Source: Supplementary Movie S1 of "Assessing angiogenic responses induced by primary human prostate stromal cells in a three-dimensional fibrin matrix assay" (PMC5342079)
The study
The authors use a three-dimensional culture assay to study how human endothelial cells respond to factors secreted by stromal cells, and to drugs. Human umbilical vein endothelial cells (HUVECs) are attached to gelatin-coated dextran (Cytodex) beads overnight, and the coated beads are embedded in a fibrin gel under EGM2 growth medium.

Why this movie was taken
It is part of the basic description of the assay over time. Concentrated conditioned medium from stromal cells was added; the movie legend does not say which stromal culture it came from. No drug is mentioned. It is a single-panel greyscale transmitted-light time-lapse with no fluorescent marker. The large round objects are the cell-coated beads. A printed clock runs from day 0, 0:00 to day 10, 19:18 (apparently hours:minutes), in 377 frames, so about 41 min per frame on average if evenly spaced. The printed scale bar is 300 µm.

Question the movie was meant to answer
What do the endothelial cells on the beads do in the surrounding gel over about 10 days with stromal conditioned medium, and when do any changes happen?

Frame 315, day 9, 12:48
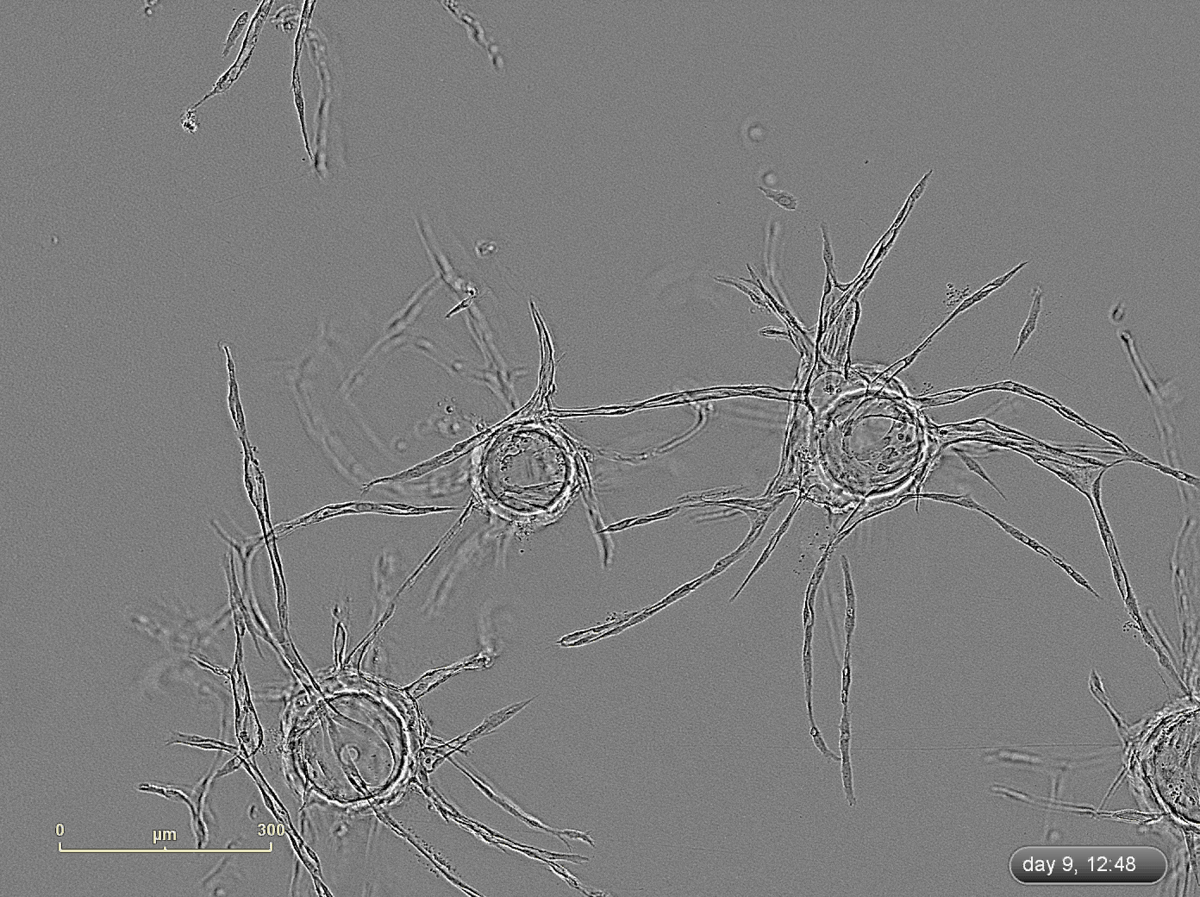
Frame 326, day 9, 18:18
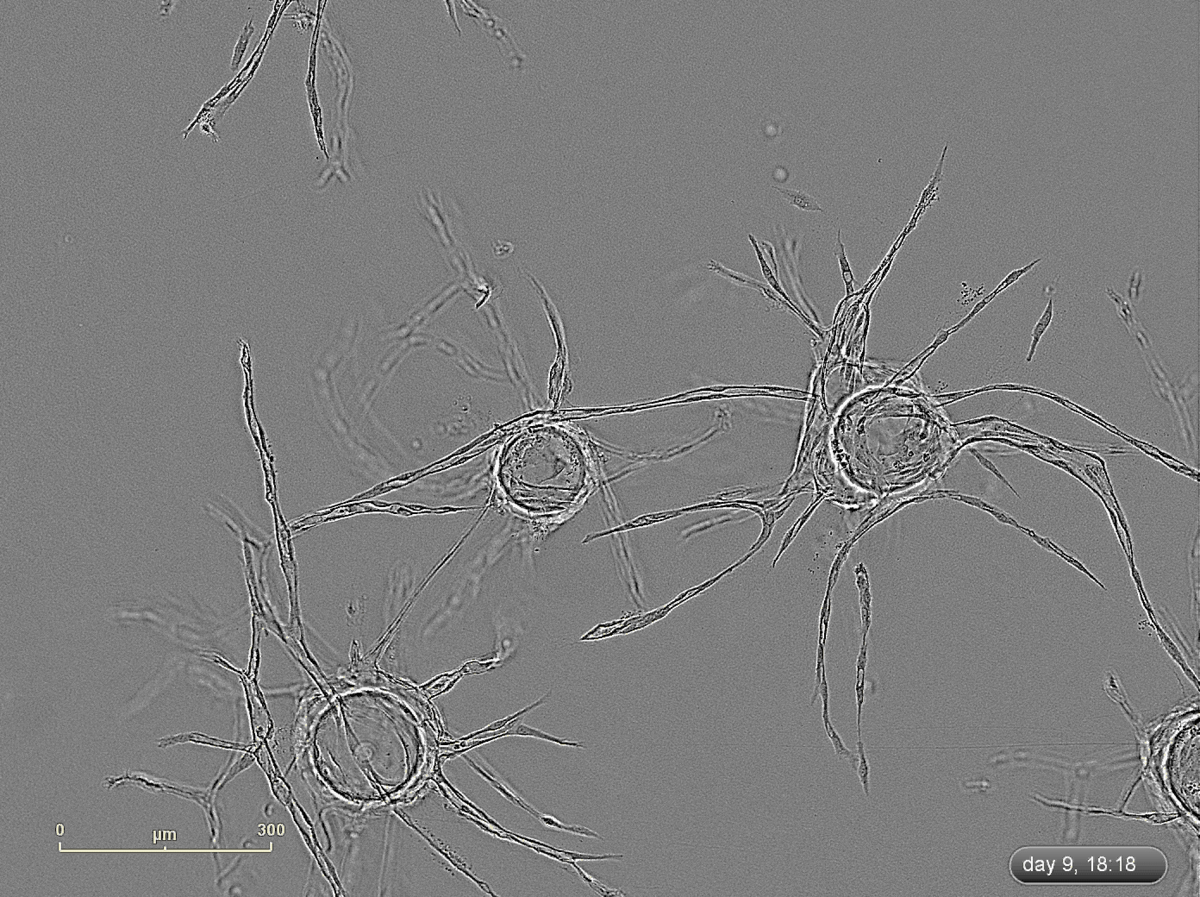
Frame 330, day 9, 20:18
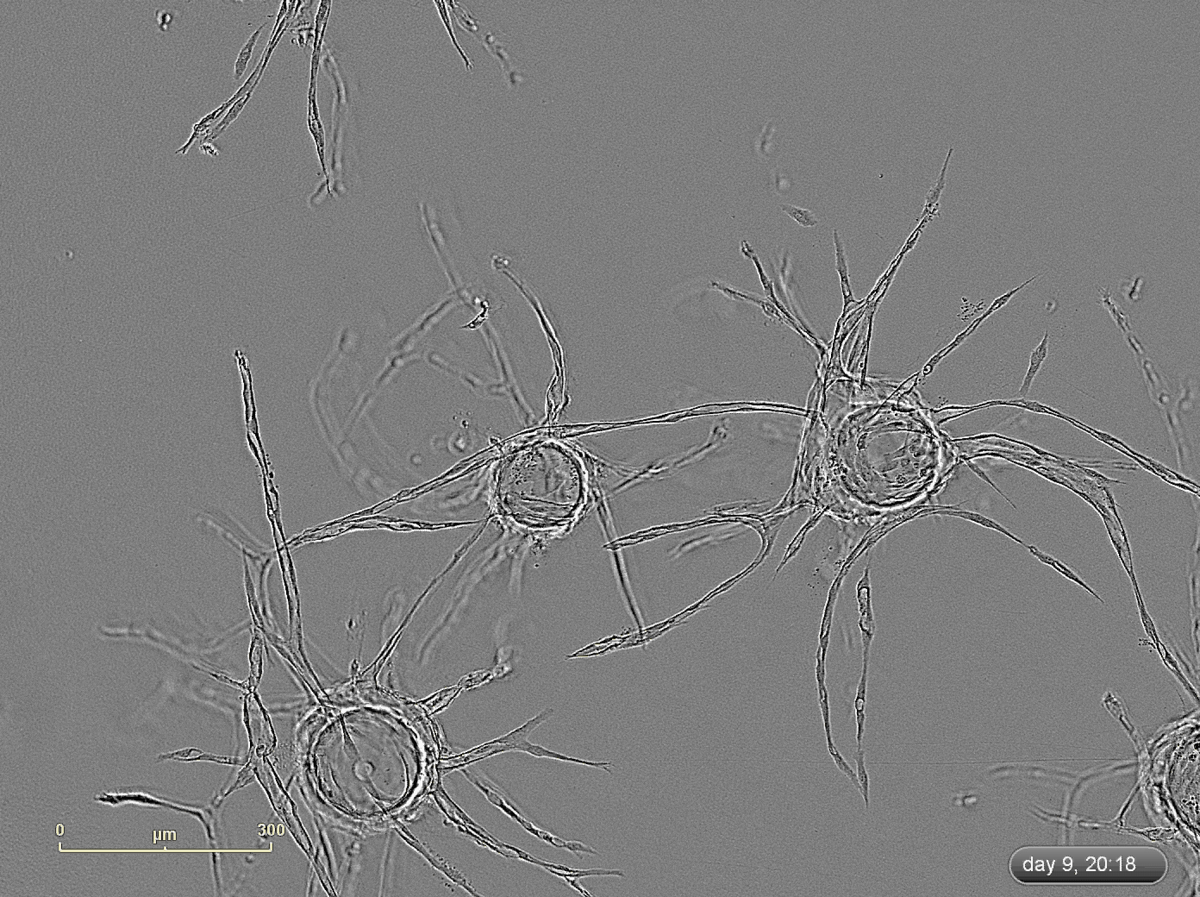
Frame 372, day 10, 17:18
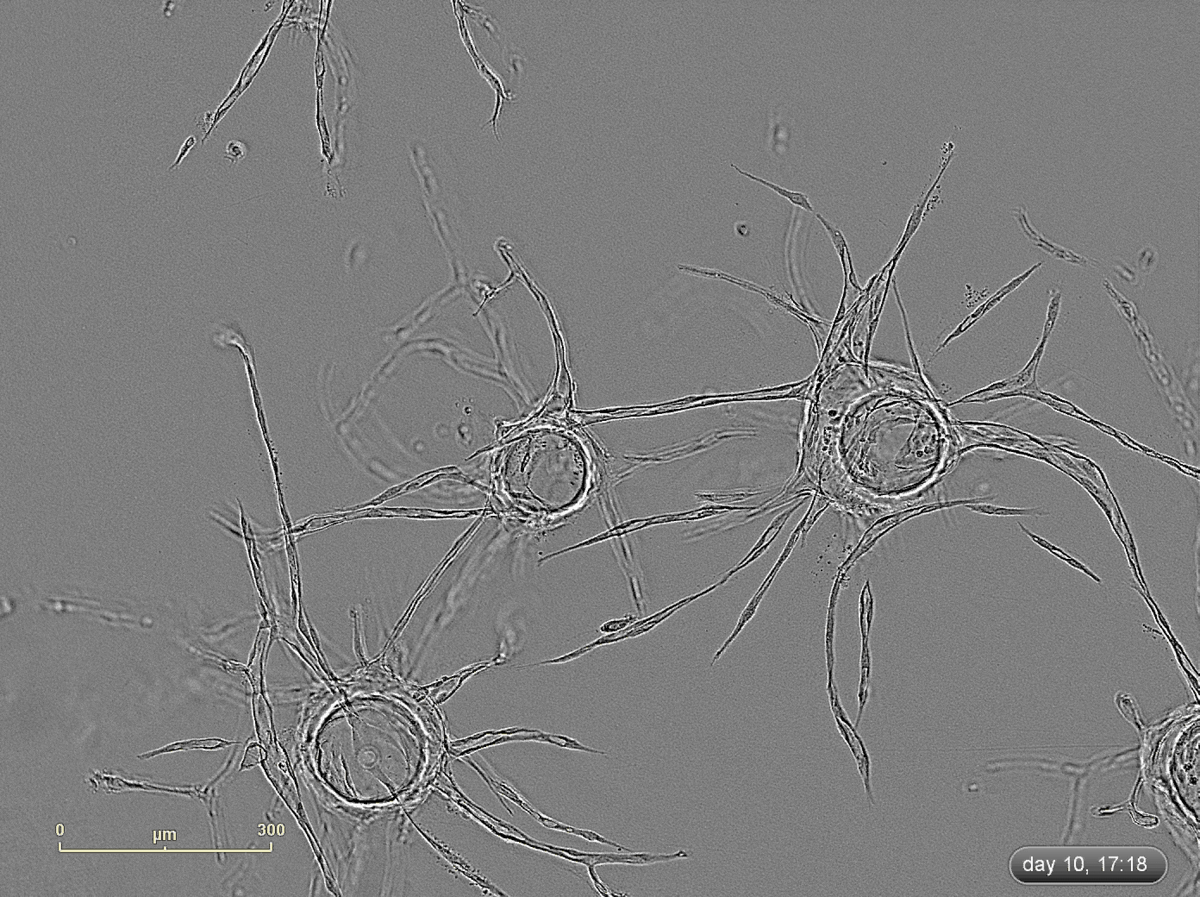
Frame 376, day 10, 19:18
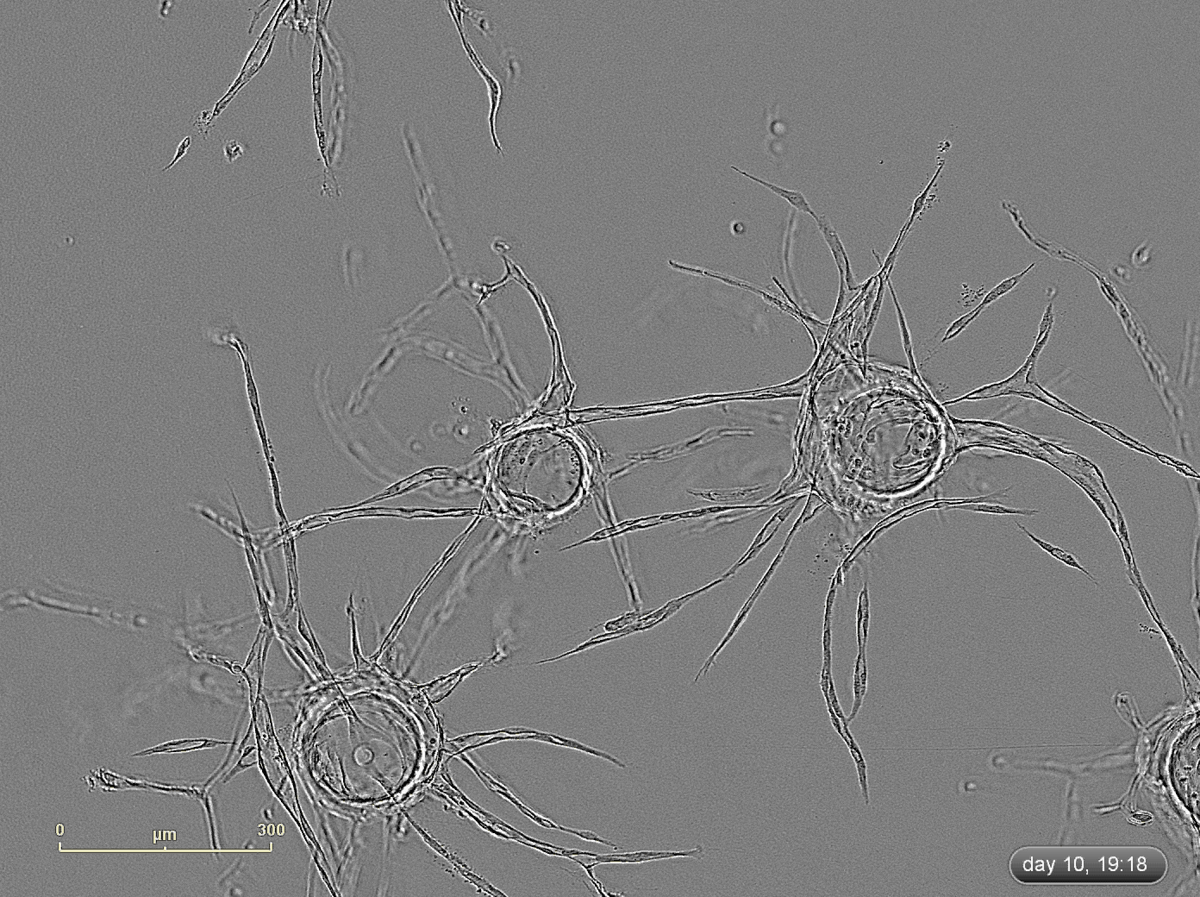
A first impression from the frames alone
An isolated cell stays viable in shape and almost in place for nearly two days, then is rejoined. Seen: an oval body is separate by frame 279 (day 8, 18:48). It changes between oval and spindle form but keeps about the same offset from the bead through frame 365 (day 10, 13:48), roughly 43 h. By frame 372 it forms a continuous line with the upper sprout, which has lengthened toward it. It also carries a long process pointing away from the bead. Known: isolated endothelial cells often die in matrix when survival signals are lacking. Inference: conditioned medium and fibrin adhesion may keep lone cells alive, and the cell may act as a parked target for the sprout. Its weak net migration is odd, since attached cells nearby advance by many micrometres per hour. Follower contact may be needed for directed invasion.

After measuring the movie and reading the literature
Cut-off vessel cells survive and touch back
A blood-vessel cell that broke off a sprout tip stayed alive in shape near the same spot for about two days, but it was not alone throughout: it briefly touched the parent sprout twice before an unstable contact at the end; of six cut-off pieces followed around this bead, only one was seen to rejoin a vessel lastingly, and fragments from another bead looked dead.

What did not hold comes first. The reported cell was not isolated for 43 hours without a break, its rejoining was not stable, and survival of shed cells is not universal in this movie. There is no control without conditioned medium, no death or junction marker, and the second file is the same movie.

What is there: the cell was the leading cell of one arm of a forked sprout. The arm thinned and broke at about frames 271-272. The cell then kept a smooth outline and visible nucleus while changing between oval and spindle forms, and close viewing supports one cell throughout. It touched the sprout at frames 295-297 and 341-342 and parted again; contact returned at 373, was absent at 374-375, and returned at 376, with frame 377 only a repeat. A link below resolution between contacts is not excluded.

Its small net movement was oscillation, with displacement levelling near 20 um. Two neighbouring attached tips also made little progress, one about zero and one about 1 um/h. This removes the main reason to propose a need for followers. The parked-target idea rests on one trajectory with two failed contacts and remains untested.

Around this bead six severed pieces, including this one, were followed by eye. All six still looked like living cells when last followed. Two divided while cut off. One, at the right, divided at 302-303, returned at about 345-350 and stayed as a branch. Two lower pieces joined each other by frame 247. Two others had not rejoined by the end. Against this, a sprout at the middle bead broke at about frame 92 and left several rounded, static bodies that look dead, alongside a blurred strand that grew. The sample is selected and not a survival rate.

All five source figures were viewed. Figure 2C appears to show this bead with loose bodies, and Figure 4A shows apparent loose cells, but the fate of such cells is not described or plotted in the parts read. Collagen sleeves in Figures 3C and 5G offer a possible guide along old paths; a faint dotted row in the gap is compatible but unstained.

The nearest paper opened proposes proliferating, reincorporating vascular islands but did not follow them in time; to-and-fro motion in isolated branches is also known. What is left is a live example in culture, with one lasting return. Matrix, junction and death labels with a no-conditioned-medium control would test the cause.

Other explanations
(a) A permanent process below resolution or out of focus: ~15%. For: gap scores often slightly above the decoy, faint persistent dots. Against: gaps of 6-48 um with retraction of both sides. Not excluded.
(b) Parked target that guides the sprout: ~15%. For: parent tip bends to the cell at 368-373. Against: two earlier contacts were followed by retraction, and the cell also reached toward the sprout. n = 1, untested.
(c) Follower contact needed for directed invasion: ~10%. Against: the two nearby attached tips measured also made little net progress. Untested by intervention.
(d) Different cell, or dying debris: <3% for this cell. Other fragments in the field may well be dead.
(e) Drift or focus artefact: <5%; the gel dot is static, but brief focus loss occurs (e.g. 280-281).
(f) Conditioned medium is what keeps isolated cells alive: cannot tell. The paper says bead-attached HUVECs remain viable without stromal factors, but those are not isolated.
These are not mutually exclusive, so the figures do not sum to one.

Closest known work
NEAREST: PMC3655287 (opened), vascular islands in rat mesentery: cut-off endothelial segments, often bridged by collagen IV, with BrdU-positive cells, inferred to reincorporate. Same: viable, proliferating, reincorporating. Differs: in vivo, fixed tissue, pericytes present; states that islands were not tracked over time. Left as new: only the direct time sequence in culture, with one lasting rejoining.
PMC6594931 (opened): linear to-and-fro movement in isolated multicellular aortic branches in collagen gel; same reciprocating motion, not a single cut-off cell.
PMC6779758 (opened): control HUVECs ~11 um/h in collagen, sprout tips ~3 um/h after day 1 in fibrin; no fate of detached cells in passages read.
PMC10849774 (opened, a check, keyword passages only): fibrin bead networks; nothing relevant found.
PMC5342079 (source): collagen sleeves re-used on regrowth.
PMC8489673 (not opened; abstract): vessel fusion and VE-cadherin dissociation/re-formation; a lead only.

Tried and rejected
Whole-frame registration was jittery and replaced by the gel dot, whose match was weak in many frames. First segmentation merged objects in some frames (e.g. 280, 368) and was not used alone for contact. First connectivity test missed the end contacts; corrected in a check. The contrast 'lone cell still, attached cells fast' was not upheld. Second file rejected as a replicate. The wider statement in my first version that severed cells in this culture are commonly viable was withdrawn after the middle bead's fragments were viewed. Only the reported cell's contacts were quantified; the other five pieces were followed by eye.

